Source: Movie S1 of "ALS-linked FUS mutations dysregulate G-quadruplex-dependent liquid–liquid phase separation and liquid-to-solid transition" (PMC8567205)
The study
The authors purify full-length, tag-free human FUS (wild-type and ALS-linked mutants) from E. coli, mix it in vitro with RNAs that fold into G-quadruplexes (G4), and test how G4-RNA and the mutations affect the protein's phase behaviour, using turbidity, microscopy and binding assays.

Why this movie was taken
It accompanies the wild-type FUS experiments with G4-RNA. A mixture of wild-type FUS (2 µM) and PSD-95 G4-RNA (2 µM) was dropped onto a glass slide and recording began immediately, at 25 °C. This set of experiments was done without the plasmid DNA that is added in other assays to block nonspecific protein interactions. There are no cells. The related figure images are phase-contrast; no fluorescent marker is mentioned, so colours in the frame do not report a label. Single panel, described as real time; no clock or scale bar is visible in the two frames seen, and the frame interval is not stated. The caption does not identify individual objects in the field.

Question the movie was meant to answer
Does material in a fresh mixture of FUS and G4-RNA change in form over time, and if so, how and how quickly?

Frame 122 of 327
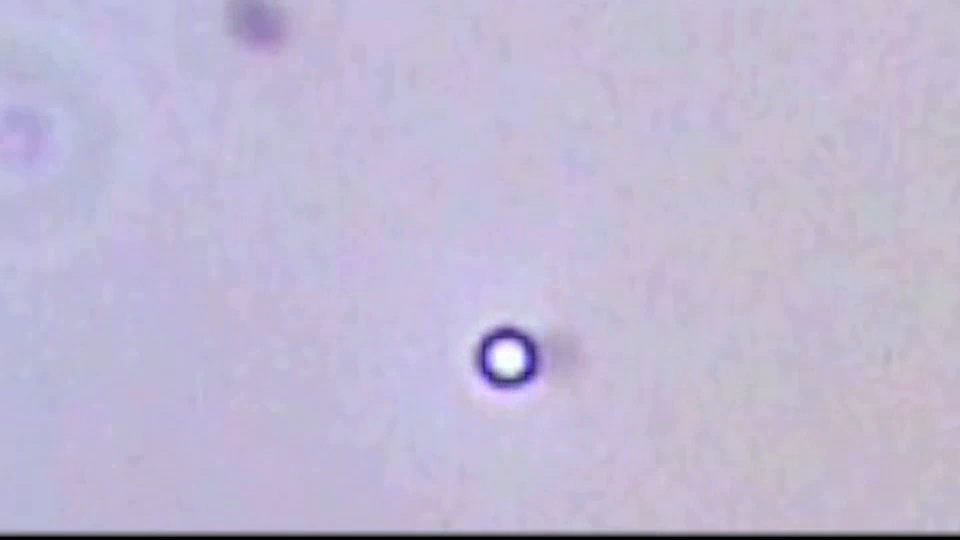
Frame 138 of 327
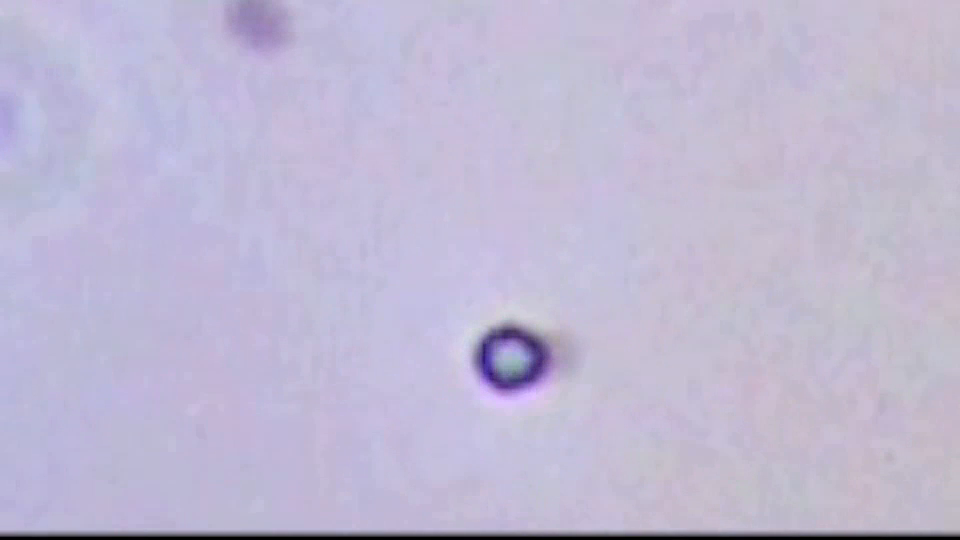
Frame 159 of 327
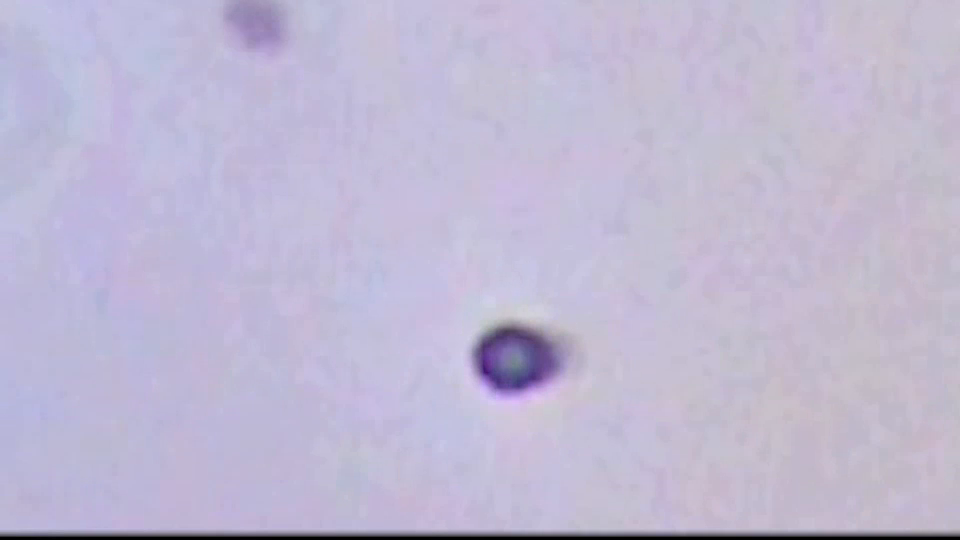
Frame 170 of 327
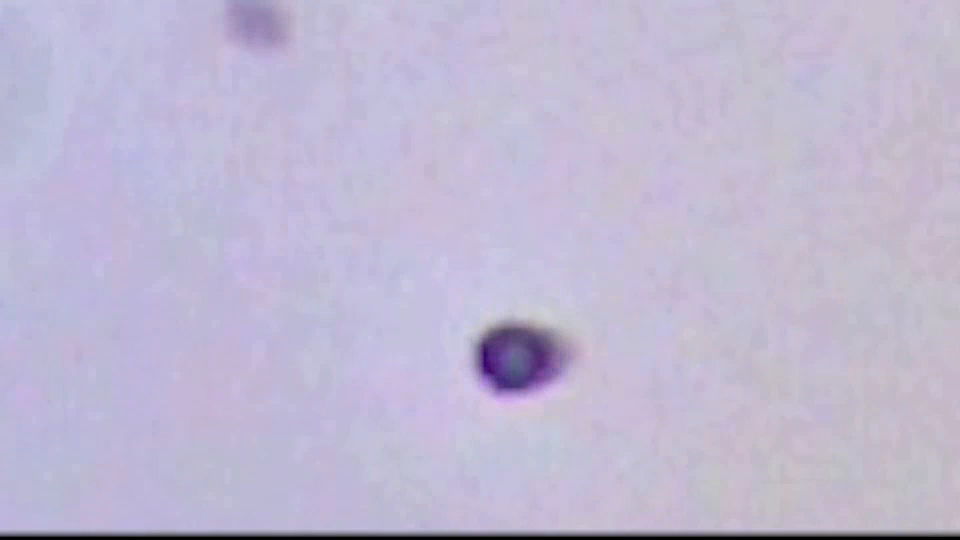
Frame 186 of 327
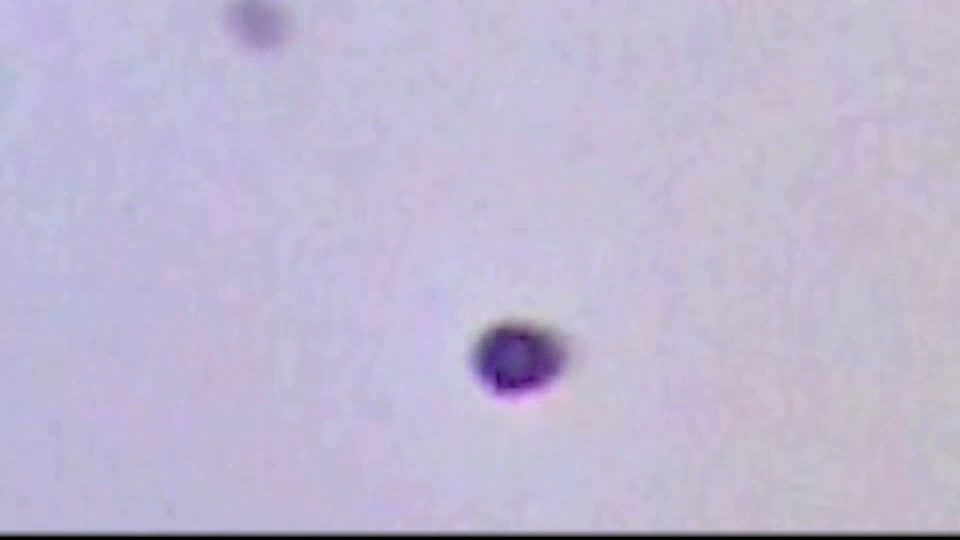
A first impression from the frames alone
The distant edge object appears to pale while the body darkens, which would reopen a shared focus or illumination change. Seen in frames: the edge object looks strongly dark through about frame 131, is visibly paler by about 138, and stays pale to the end. It does not move. My notes used its constant contrast and sharpness as the main argument within this movie against whole-field refocusing, and the contact sheets do not support that. Inference: two objects far apart that change contrast in the same window suggest a small focus shift, an illumination change or a flow-driven height change, on top of or instead of a FUS-RNA material change. Established optics: a refractile sphere can pass from a bright centre with a dark rim to a dark blurred disc when focus shifts. A real but spatially widespread conversion of both objects would also fit, and would be more interesting biologically. The object is clipped and compressed, so this needs measurement.

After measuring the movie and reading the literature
Edge object does not clearly fade as droplet darkens
A dark speck at the edge of the field keeps its darkness to within about 5% while a single protein-RNA droplet turns from bright to dark, so the lasting shared fade that suggested a focus or lighting change is not there, although a very small focus shift cannot be ruled out.

The question was whether a dark speck at the top edge of Movie S1 pales just as the central FUS-RNA droplet turns from bright to dark. If so, a focus or lighting change might explain both, and the paper's liquid-to-solid reading would weaken. One test is missing: there is no through-focus series of a stable droplet. The evidence below is one conversion event in each of three movies.

A lasting fade is not there. The droplet's centre falls from about 49 grey levels above background to 100 below by frame 205. The speck's core contrast goes from 45.6 to 43.5, then back to 46.5 in frames 234-265. The compressed video refreshes about every eight frames and shifts contrast by 1.7 levels each time; steps in speck and droplet are uncorrelated (0.06). Fades of 10% or more injected into the same pixels stand clear of this noise; 5% is borderline and slight blur is invisible. Background brightness is steady. Shown on one sheet the speck looks alike before and after; in the supplied sheets the apparent change falls where one sheet ends and the next begins.

Some measurements point the other way. The speck drops 3.7 levels at frame 114, and its edge softens briefly at 131-150. In Movie S3 a stuck rod pales throughout, and by about 5 levels as the droplet starts to convert, which is inside its usual drift. A small focus shift is therefore not excluded.

It is unlikely to be the main cause. In Movie S2 one droplet converts (-105 levels) while four of four reference objects, including a second bright-centred droplet, stay within their normal drift. In Movie S3 the rod had already lost a third of its contrast while the droplet was still bright. In Movie S1 the droplet shifts 3.5 pixels at frame 114 with the speck almost still, then swells and bulges toward a grey neighbour. Plain refocusing would not be expected to do that (inference).

What triggers the collapse is untested. Local height change, contact with a neighbour and wetting of the glass all remain open, and nothing here shows that the dark body is solid.

The paper reports the conversion (Fig 6, Movies S1-S3; Figs S8-S10 show aggregates), and nothing I read mentions reference objects or focus. The first reader's finding is best filed as a false alarm. Measuring it weakens, but does not remove, one objection to the paper's reading.

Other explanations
1. Small field-wide focus shift contributing, about 12%. For: 5% contrast drop and transient slope dip in S1; S3 rod pales 5 levels at conversion onset (-64.2 to -58.9) and loses half its peak and over half its sharpness over the movie (108 to 52; 13.2 to 4.9), as defocus drift would give. Against as main cause: S3 droplet stayed at +48 to +58 through frame 305 while the rod fell by a third (-96 to -64); S2 references are flat during conversion, 4 of 4; S1 body grows lopsidedly and does not recover.
2. Illumination change, under 2%. Against: background constant to about 0.3%.
3. Local height change of the body (detaching, rolling, sinking) contributing, about 25%. For: displacement precedes darkening in S1. Against: lasting growth and bulge. Not tested.
4. Contact with a neighbour or wetting of glass as trigger, about 35% as a contributor. For: S1 bulge toward the satellite; movie legends describe collision (S2) and sequential collapse of neighbours (S3). Against: the left droplet in S2 converts with no resolved neighbour. Not tested.
5. Both S1 objects truly converting, about 2%: no lasting change in the edge object.
Rivals 3 and 4 can hold alongside the main reading.

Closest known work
Nearest: PMC8567205 (opened), the source: same conversion of bright droplets to dark aggregates; it does not examine reference objects. Left as new: only the negative check that the other objects do not clearly change with the droplet, which is a control, not a discovery. PMC13309791 (opened in passages): rG4 RNAs tune FUS phase separation and it revisits the PSD-95 and CaMKII alpha RNAs; no single-droplet focus question in the passages read. PMC12661020 (opened in passages): alpha-synuclein condensates that wet glass more mature faster; bears on rival 4, but different protein and hours rather than seconds. PMC11648224 (search abstract only, not opened): rG4 and calcium drive tau sol-gel transition.

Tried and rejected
Ring radii of the drifting out-of-focus droplet as a focus gauge: mostly 69-78 px to frame 117, but several fits fail (30 px), and fits at the clipped edge give 63-66 px at 133-141; that could be a bad fit, droplet drift in height or a focus shift, so it counts neither way. First block analysis ran out of memory, redone in a check. One S3 rod value (frame 101) is spoiled by a passing object. S2 reference droplet is obscured by a passing particle around frames 365-377. A small S3 object at right was sought as a third conversion but my coordinates missed it (flat trace), so it is not counted. Absolute time not assigned: no playback rate in the decoded frames.

